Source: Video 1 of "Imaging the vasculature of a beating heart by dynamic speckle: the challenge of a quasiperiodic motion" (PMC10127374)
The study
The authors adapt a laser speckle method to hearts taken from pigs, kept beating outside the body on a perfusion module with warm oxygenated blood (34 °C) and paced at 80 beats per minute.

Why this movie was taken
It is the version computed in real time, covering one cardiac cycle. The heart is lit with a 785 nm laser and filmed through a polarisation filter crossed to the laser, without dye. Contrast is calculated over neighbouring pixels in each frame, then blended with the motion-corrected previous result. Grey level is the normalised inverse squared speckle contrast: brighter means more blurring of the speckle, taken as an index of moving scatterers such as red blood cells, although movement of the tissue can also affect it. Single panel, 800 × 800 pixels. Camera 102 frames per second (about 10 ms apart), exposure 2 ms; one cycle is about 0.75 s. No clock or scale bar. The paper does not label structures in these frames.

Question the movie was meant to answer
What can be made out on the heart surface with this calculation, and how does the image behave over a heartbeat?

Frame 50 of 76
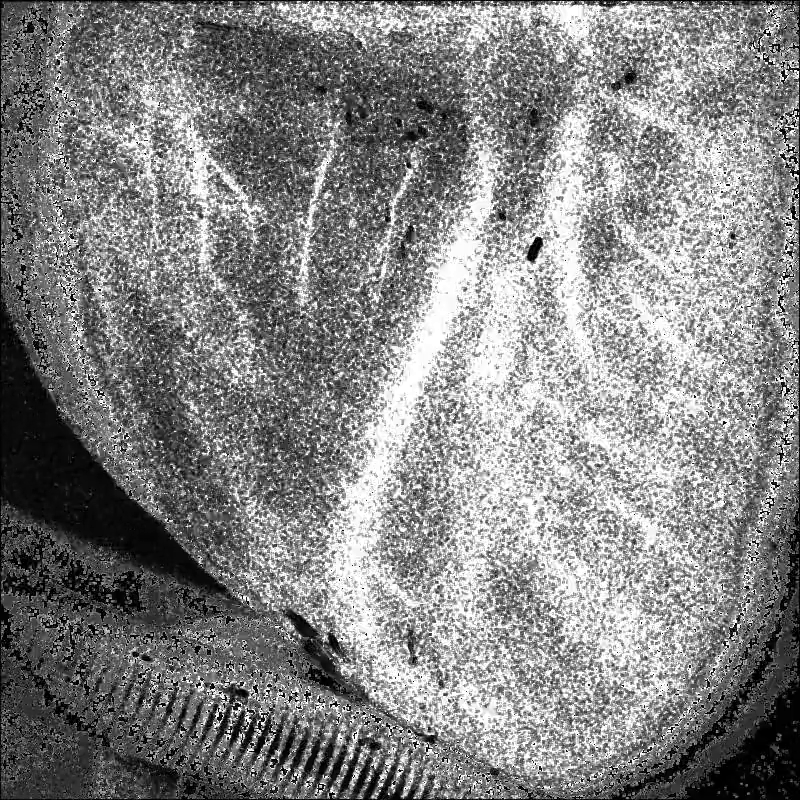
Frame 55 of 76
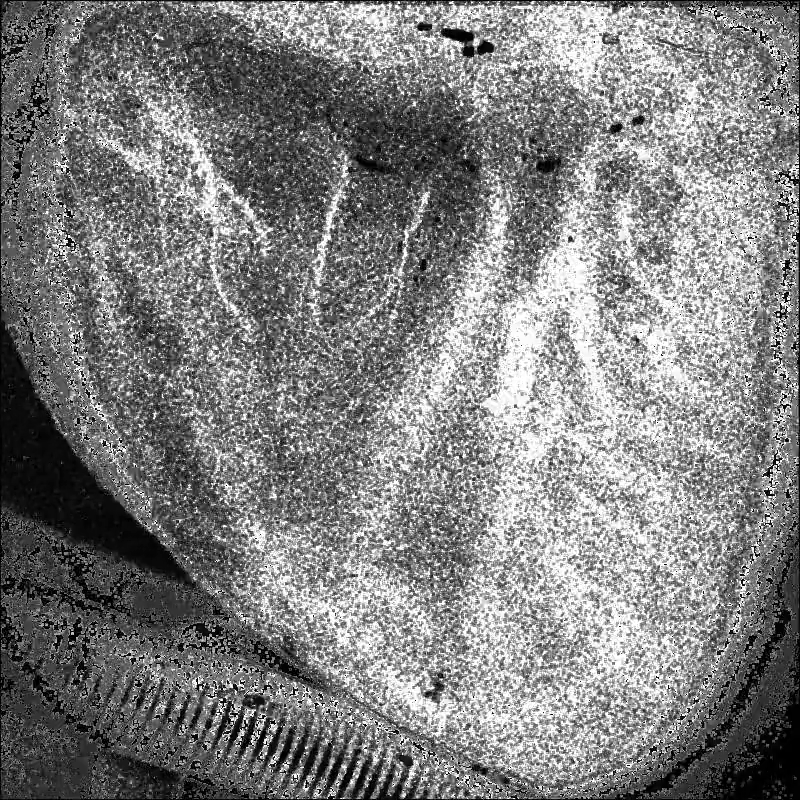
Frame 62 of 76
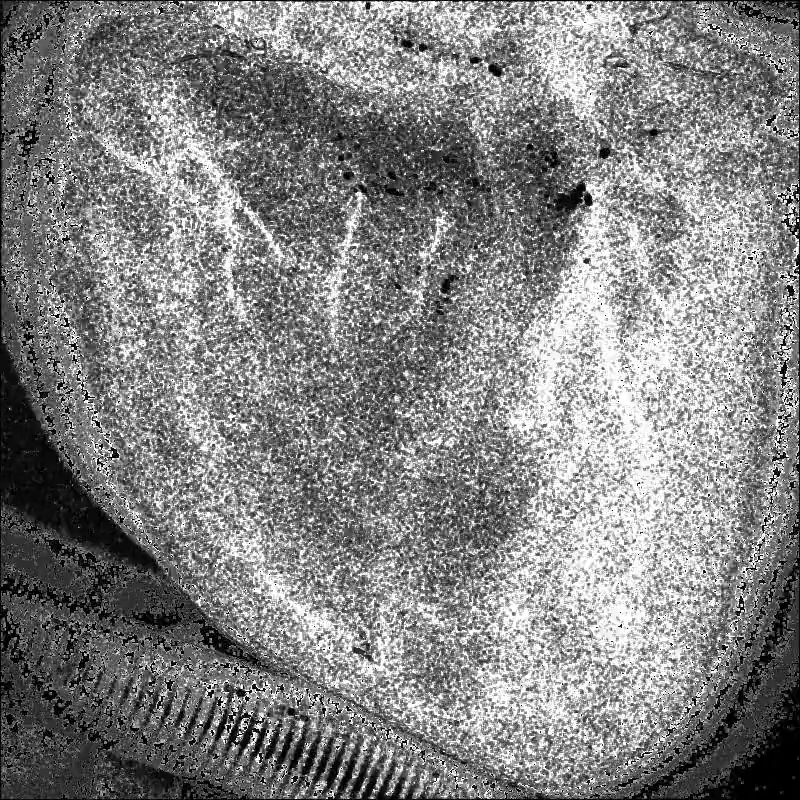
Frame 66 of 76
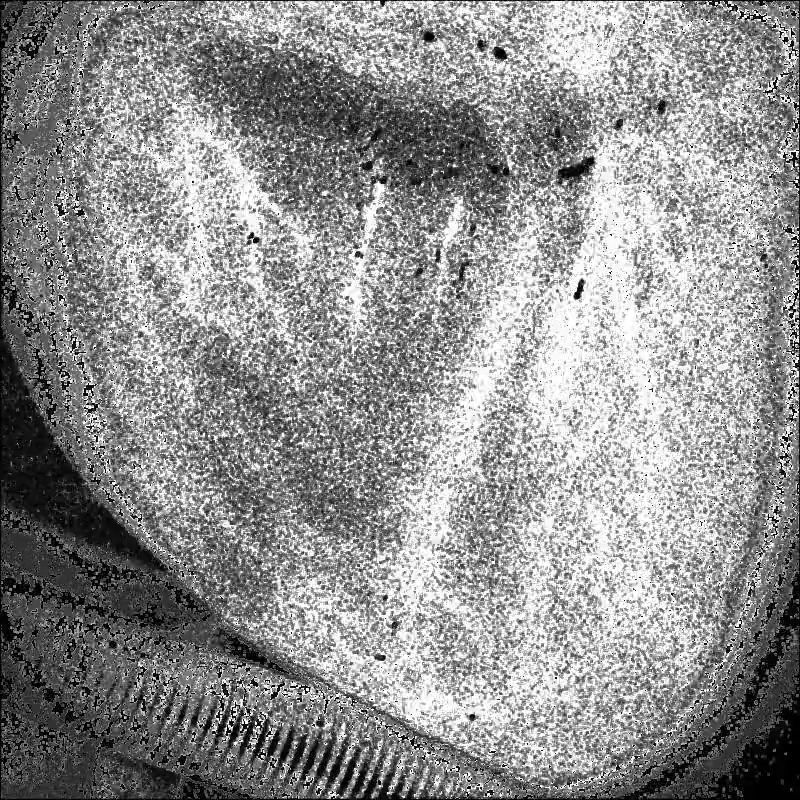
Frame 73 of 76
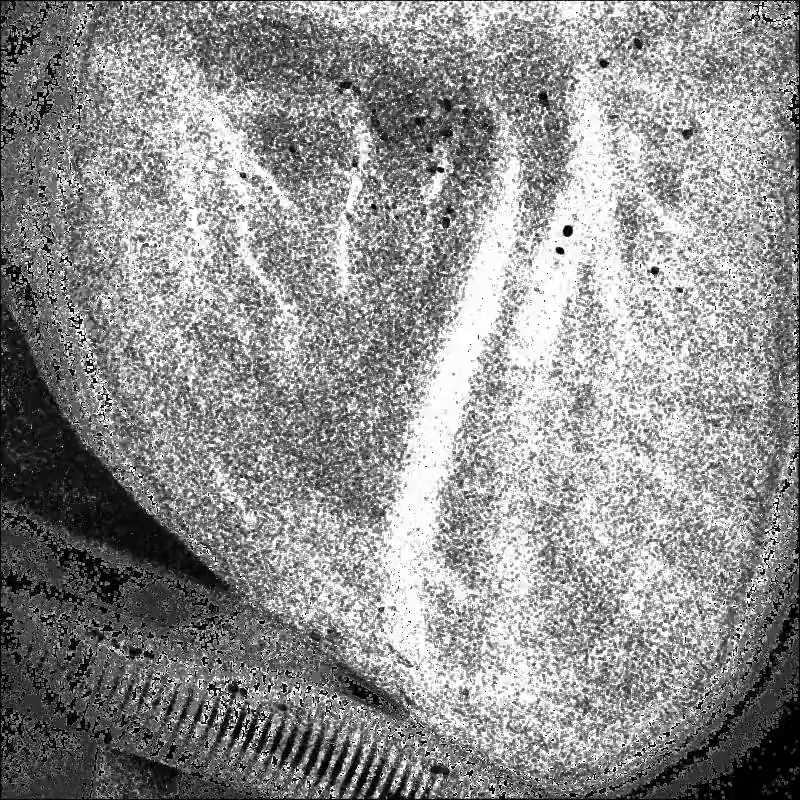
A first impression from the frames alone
The long trunk's fade and return are both spatially ordered: the apical half goes first and comes back early, while the basal segment fades last and returns last. Seen: at frames 54-56 the apical half has nearly merged with the muscle while a basal streak is still visible. By frame 58 the base is almost gone too. At frames 66-67 the middle and apical course is back as a band, and the basal segment becomes solid only around frames 69-71. Known: contraction and relaxation launch backward-travelling waves from the intramural microcirculation into the surface arteries, so a distal-first sequence is a sensible expectation. Inference: the order may be a distal-to-proximal flow change, or distal muscle squeezing and releasing its own branches earlier. The apparent lag of some tens of milliseconds looks long for a pressure wave. That leaves regional contraction timing, or fat over the base lowering its signal, as serious rivals. Earlier notes explained only the basal lag, and by depth, not the ordered fade.

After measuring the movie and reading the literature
Heart vessel fades tip-first, returns almost all together
In one perfused pig heart, as it contracts, the blur signal of a large surface vessel falls to half about 10 to 30 milliseconds earlier near the tip of the heart than near its base, but when the heart relaxes the signal returns along the vessel within about one movie frame.

The bright trunk is lit in diastole and almost vanishes as the heart contracts. The first reader said the apical part fades first and the base returns last. In one heart and one reference cycle, the first claim holds for half-fade in 2 of 2 reconstructions; the second, at the stated size, holds in 0 of 2.

What could not be tested comes first: there is no second heart, raw contrast over separate beats, flow, pressure, fat thickness, pacing site or vessel label. The cause therefore stays untested.

Nine stations were followed. In the offline movie, half-fade runs from frame 50.6 near the apex to 53.8 near the base with no adjacent step reversed; subtracting nearby muscle leaves the order with two tiny reversals. The real-time movie is less tidy: the raw spread is about 15 ms, three of eight steps are reversed and the latest station is mid-basal. Return is within 0.7 frame in the raw offline movie and within about one frame elsewhere; the base is already lit by frames 65-66.

Several measurements go against a simple travelling fade. The apex starts first but reaches its minimum one or two frames later than the base. At low fixed brightness the real-time apical stations cross last. Clipping is heavy mid-basally.

A fixed optical difference should make apex and base retrace one curve. For trunk-minus-muscle they form a loop at all five levels tested in the offline movie; raw signal shows it only at higher levels. This favours a real time difference but, with changing motion, does not prove one. In four of nine stations the trunk becomes darker than the muscle on its left despite movement, which suggests slowed blood. The base moves faster than the apex during the fade, so motion may help it stay bright.

My preferred cause, at about 40%, is apex-first contraction. The apical band shortens earliest and is at 0.86-0.88 by frame 50. Ventricular pacing is described as making early-activated regions shorten first, and these hearts are paced on the epicardium. But the basal band shortens second and fades last, so the match is only partial. A backward compression wave fits in direction, though the delay looks long.

The paper neither plots nor discusses this; Figs 3c and 6c only show the dimmed trunk, and Figs 1, 4, 5 and 9 were not opened. The nearest work, single-site Doppler with pacing (PMC3692435), already establishes systolic stopping and its change with pacing. What remains is an ordering along one vessel in one heart.

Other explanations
1. Static optics: fat, depth, calibre, clipping or flank brightness (about 25%).
- For: mid-basal stations are brighter and more clipped, and a slow fade turns amplitude differences into time differences; fixed-level order is mixed.
- Against: at equal basal trunk-minus-muscle signal in Video 2 (56, 75, 94) the apex is 1, 13, 31 on the fade and 29, 45, 66 on the return; all five levels agree. 
- Limits: raw signal agrees only at the upper three of five levels in Video 2 (102 against 94 and 109.5 against 109.3 go the other way or tie) and upper four in Video 1. Motion background differs between phases, so the loop is not decisive.

2. Backward compression wave as sole cause (15%).
- For: direction and phase; early systolic backward compression waves decelerate flow.
- Against: about 20 ms over half the trunk is of order 1 m/s if a pixel is 0.1 mm (assumed; no scale bar), and the return has no matching order beyond about one frame.

3. Tissue motion propping up the base (12%).
- For: at frames 46-50 the base moves faster (6.5-8.0 px per frame) than the apex (4.6-6.0), so its blur may persist.
- Against: trunk-minus-muscle keeps the order; apical speed peaks slightly later (frame 52 against 49), which would delay, not advance, the apical fade.

4. Recursive filter or motion-correction lag (8%).
- For: weight 0.3 delays Video 1 by a few frames.
- Against: the order is clearer in Video 2, which does not use that filter.

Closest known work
Nearest: PMC3692435 (opened, passages): Doppler of the mid anterior descending artery in 6 open-chest dogs. Same: systolic reversal or stopping of flow, changed by ventricular pacing. Differs: one site. Left as new: an ordering along one vessel, from one heart, without flow proof.

Others, all opened as passages:
- PMC5621714: coronary wave intensity review; backward compression waves decelerate flow in early systole. No spatial image.
- PMC10895051: speckle on beating mouse hearts, diastolic-high and systolic-low signal. 25 Hz, 0.1 s time constant, region averages.
- PMC8919076: cardiac-to-coronary model; asynchronous activation named as a possible use, no such measurement.
- PMC10821768: speckle flow in rabbit myocardial vessels; cardiac motion and space-time evolution left as future work.

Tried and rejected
- First optical-flow strain run: points failed to rebound in relaxation, so strain was not used. Replaced by forward-backward checked tracking to frame 60; an intermediate run returned nothing.
- Trunk minus both flanks: not relied on, because the right flank meets the neighbouring bright vessel.
- Fixed level 120 (both movies) and 140 (Video 1): mixed or reversed at the apex, where signal hardly falls below these levels; reported as counter-evidence, not discarded.
- Ordered return with base last at frames 69-71: rejected beyond about one frame. At fixed level 200 in Video 2 the apical stations 7-8 return about one frame later than mid-basal ones, the opposite direction.
- Inverting the recursive filter: not attempted, because scaling and clipping make it unsafe.

